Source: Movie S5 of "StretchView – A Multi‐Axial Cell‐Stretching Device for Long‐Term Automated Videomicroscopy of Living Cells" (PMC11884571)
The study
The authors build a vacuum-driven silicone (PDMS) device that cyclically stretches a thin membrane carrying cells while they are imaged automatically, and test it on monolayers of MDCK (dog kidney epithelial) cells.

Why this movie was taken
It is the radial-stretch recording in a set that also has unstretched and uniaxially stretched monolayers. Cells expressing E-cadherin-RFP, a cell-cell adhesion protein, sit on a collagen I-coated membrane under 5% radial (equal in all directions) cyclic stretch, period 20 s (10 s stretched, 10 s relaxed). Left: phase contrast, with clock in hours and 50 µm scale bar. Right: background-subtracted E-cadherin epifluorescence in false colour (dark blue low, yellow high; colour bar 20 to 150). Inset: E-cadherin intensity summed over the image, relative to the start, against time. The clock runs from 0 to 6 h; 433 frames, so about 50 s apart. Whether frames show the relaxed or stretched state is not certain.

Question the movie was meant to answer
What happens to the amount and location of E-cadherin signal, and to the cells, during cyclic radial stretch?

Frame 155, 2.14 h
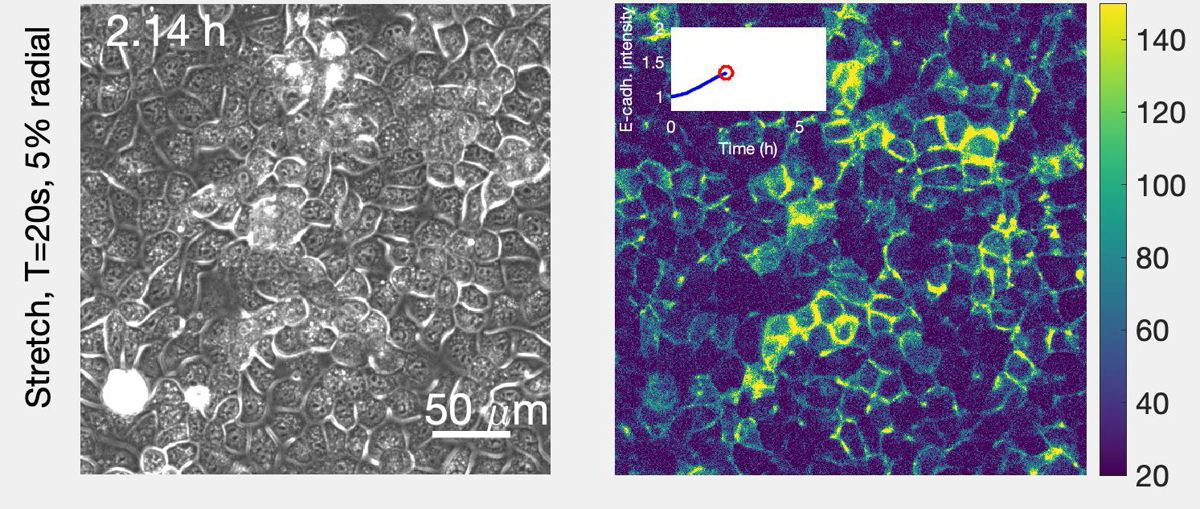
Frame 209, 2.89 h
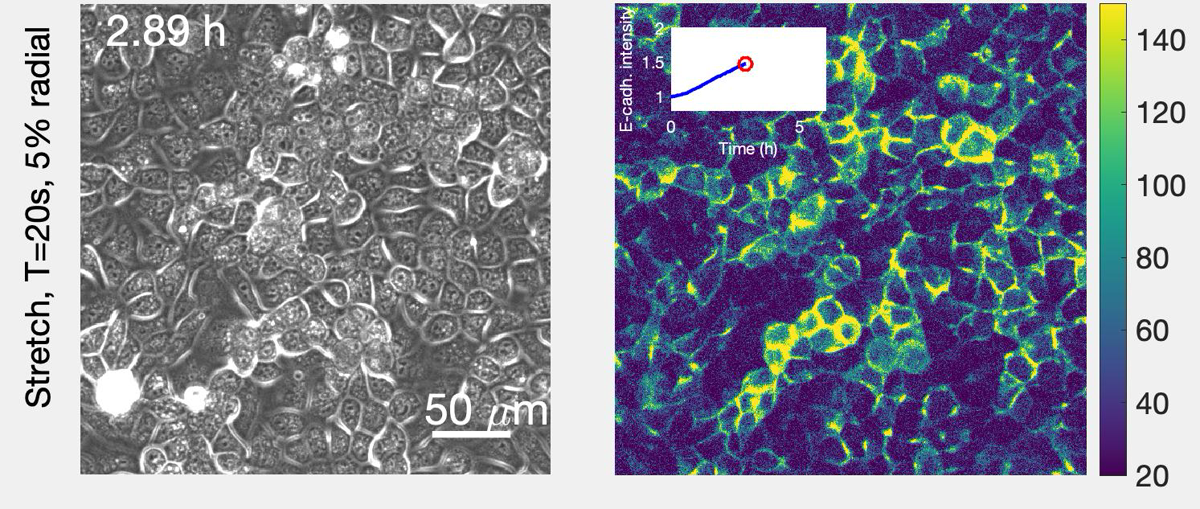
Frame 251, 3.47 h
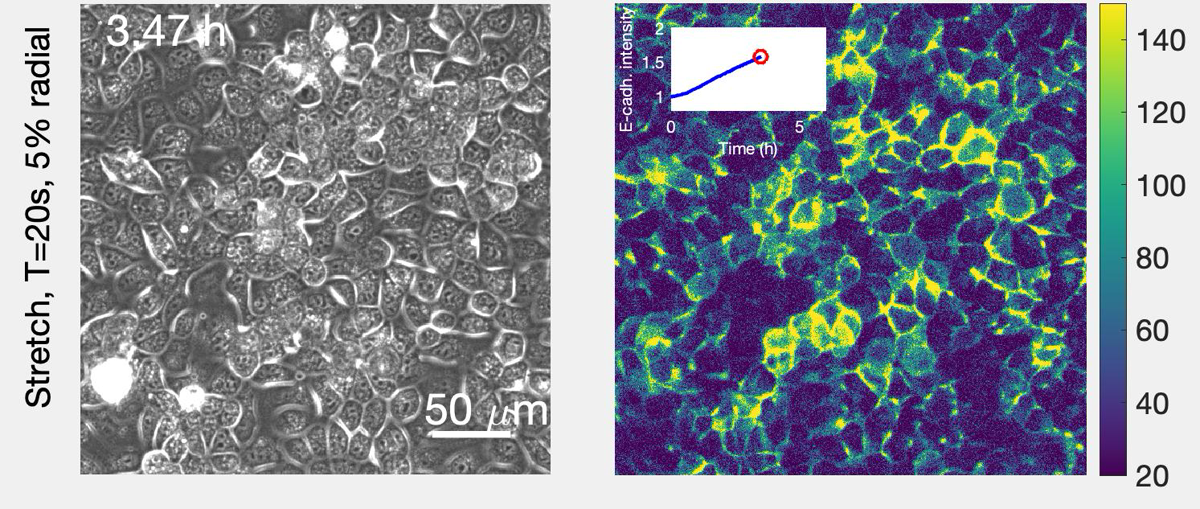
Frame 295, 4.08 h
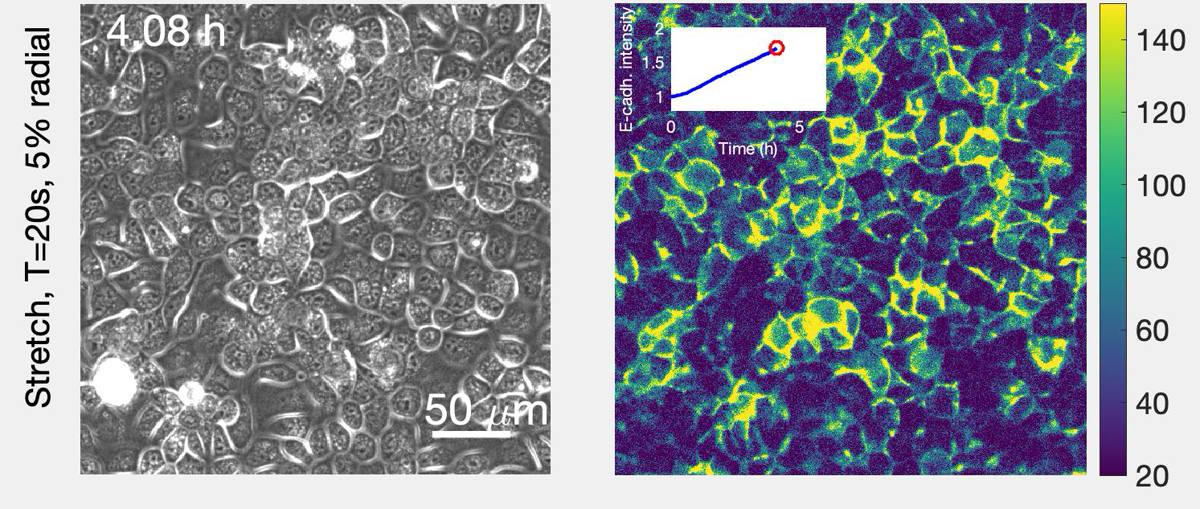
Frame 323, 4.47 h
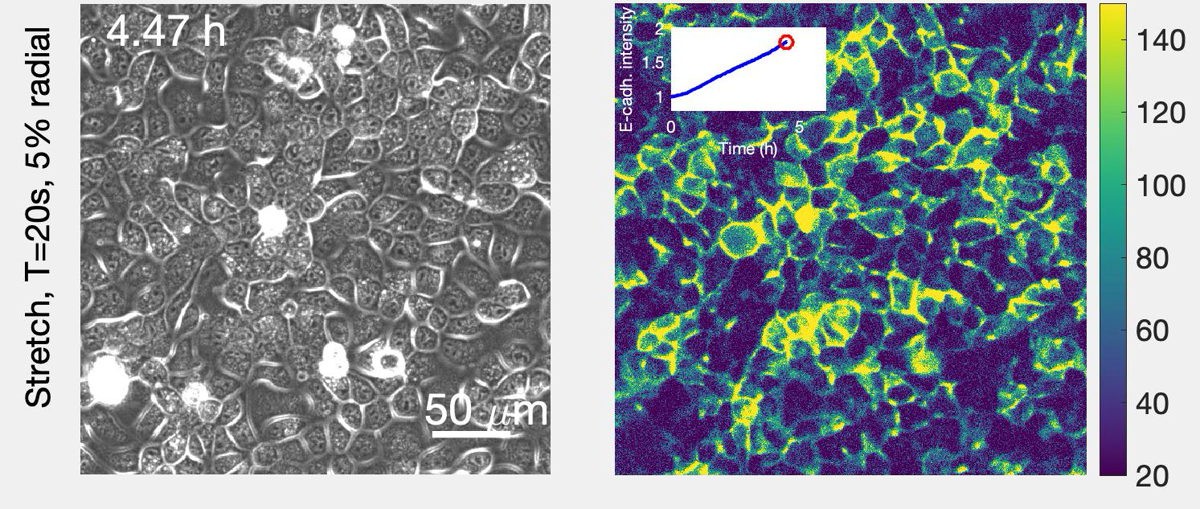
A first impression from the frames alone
Rounding and dividing cells cluster around dying cells in space and time. Seen: the lower-left deaths (by 1 h and at 1.6 h) are followed by two divisions nearby or toward the same edge at about 1.9-2.1 h. After the central cell dies (about 4.15-4.3 h), divisions follow up-left and left of it (about 4.3 and 4.64 h), and three cells close to it round up with E-cadherin rings at about 5.4-5.6 h. Established: in some tissues, loss of a cell is followed by division of a neighbour, and stretch can promote division. Inference: corpses that are not shed may locally stretch or signal to neighbours, so turnover may be paired locally. One of the early cells was already rounding before the 1.6 h death, so causality can run either way or be absent.

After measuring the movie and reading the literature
No detectable clustering of divisions around dying cells
In one film of a stretched sheet of kidney cells, ten dividing or rounding cells began rounding near five timed deaths no more often than chance predicts, and one supposed dividing neighbour turned out to be a dying cell; the numbers are too small to rule out a weak link.

What is missing comes first: no unstretched or second field could be scored, scoring was not blind, and the film has no marker of cell-cycle stage or death pathway. The result covers one field, five timed deaths and ten mitoses.

The first reader suggested that cells round up and divide around dying cells. The events are mostly real. Five cells die on film, each turning abruptly phase-bright: lower left at 1.6 h, centre at 4.11 h, two at lower centre soon after, and one right of centre at 5.64 h. The small lower-left body was already shrunken at the first frame. Seven cells split and three more round up late without splitting.

The pairing is much weaker. Of the six mitoses the reader tied to a corpse, two began rounding before the death (one by 0.8 h, one by about 6 min, close to the dating error), one was 130 µm away, and three rounded after the central death: one 8 min later at 46 µm, two 1.4-1.5 h later at 53 and 76 µm. A seventh ringed cell, the closest to the central corpse, does not divide; it dies at frames 406-408. Three of the seven splits had no recent death nearby.

Dated by rounding onset, one of ten mitoses follows a death within 50 µm and 1 h, against 0.4 expected. Within 80 µm and 2 h, four follow and six precede a death, against 3.6 and 3.8 expected. Nearest-corpse distance for nine mitoses was 77.3 µm, against 77.4 µm at random.

Some measurements lean the other way. Dated by splitting, all six windows of 50-80 µm show more pairs than expected, the best with p = 0.03 by time shuffling and 0.05 by random position, uncorrected. Two of its three pairs are cells that rounded before the death, and one of those never split on film. An uncounted candidate, T, sits beside the 1.6 h corpse. The test finds planted strong pairing (p = 0.0025), so it rules against a strong link, not a weak one.

The paper's text and captions read do not discuss divisions near deaths; the pictures of Figs. S4, 6 and 7 could not be viewed. The nearest paper opened, PMC12571905, links stretch to division and crowding to extrusion in MDCK cells. Death-driven division is reported elsewhere (PMC6400930, PMC11578469; abstracts). Independent background events, paired by selective viewing, remain the best reading, at about 75%; cause and mechanism are untested.

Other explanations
1. A death hastens or triggers mitosis nearby, by stretch or signals. About 12%. For: W, 8 min and 46 µm after Dc; H and E 1.4-1.5 h after; split-time p 0.03 in the best window; precedents in other tissues. Against: no excess by rounding onset, 0 of 10 within 30 µm, A and V rounded first. Mechanism untested.
2. Mitotic rounding or crowding precedes a neighbour's death. About 6%. For: by onset, 2 before against 0.8-0.9 expected (50 µm, 1 h) and 6 against 3.8 (80 µm, 2 h); I divides 38 µm from the site where D5 dies. Against: small counts, no separate p value computed, and the split-time count before death is 0 at 50 µm, 1 h.
3. A shared local environment, such as raised crowded patches, promotes both. About 7%. For: Dc, D4 and D5 die in raised patches by eye. Not tested: local density was not measured.
4. Imaging artefact. Rejected for the events themselves: no repeated frames, and clear cases show in both channels. Bias remains: the plot inset and scale bar hide parts of the field.

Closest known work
Nearest paper opened: PMC12571905 (passages), MDCKII monolayers; states that stretch promotes division and crowding promotes live-cell extrusion, both through Piezo1. Same cell type; its own new result concerns which crowded cells extrude. The passages read do not test division beside retained corpses under cyclic stretch.
Nearest in idea, abstracts only: PMC6400930, apoptotic bodies with Wnt8a make neighbouring stem cells divide in living epithelia; PMC11578469, apoptotic vesicles with Mif drive compensatory proliferation in larval zebrafish. They report induced division; here none is shown.
Abstracts only: PMC5193341, cell death alters division orientation in the fly wing disc; PMC9499537, apoptosis-induced ERK waves in human colon monolayers.
Left as new: nothing shown. Only an untested question remains, whether retained corpses in a stretched MDCK sheet affect neighbours.

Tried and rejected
Automated E-cadherin ring detector: ranked division A first, but its second hit was the dying cell G, and the rest of the list was not usable without checking, so events were scored by eye and by text maps. T (116,350), beside the D2 corpse, shows a partial ring at ~236-248 with no confirmed split and was not counted; if it is a mitosis it lies about 21 µm from D2 and 1.7 h after it, which would favour the reader. J, F and R: bulging or overlapping cells with no confirmed division. B is hidden in fluorescence by the inset; D and L unconvincing. Onset frames are single-observer and not blind, with an error of a few frames. Checks returned no pictures.

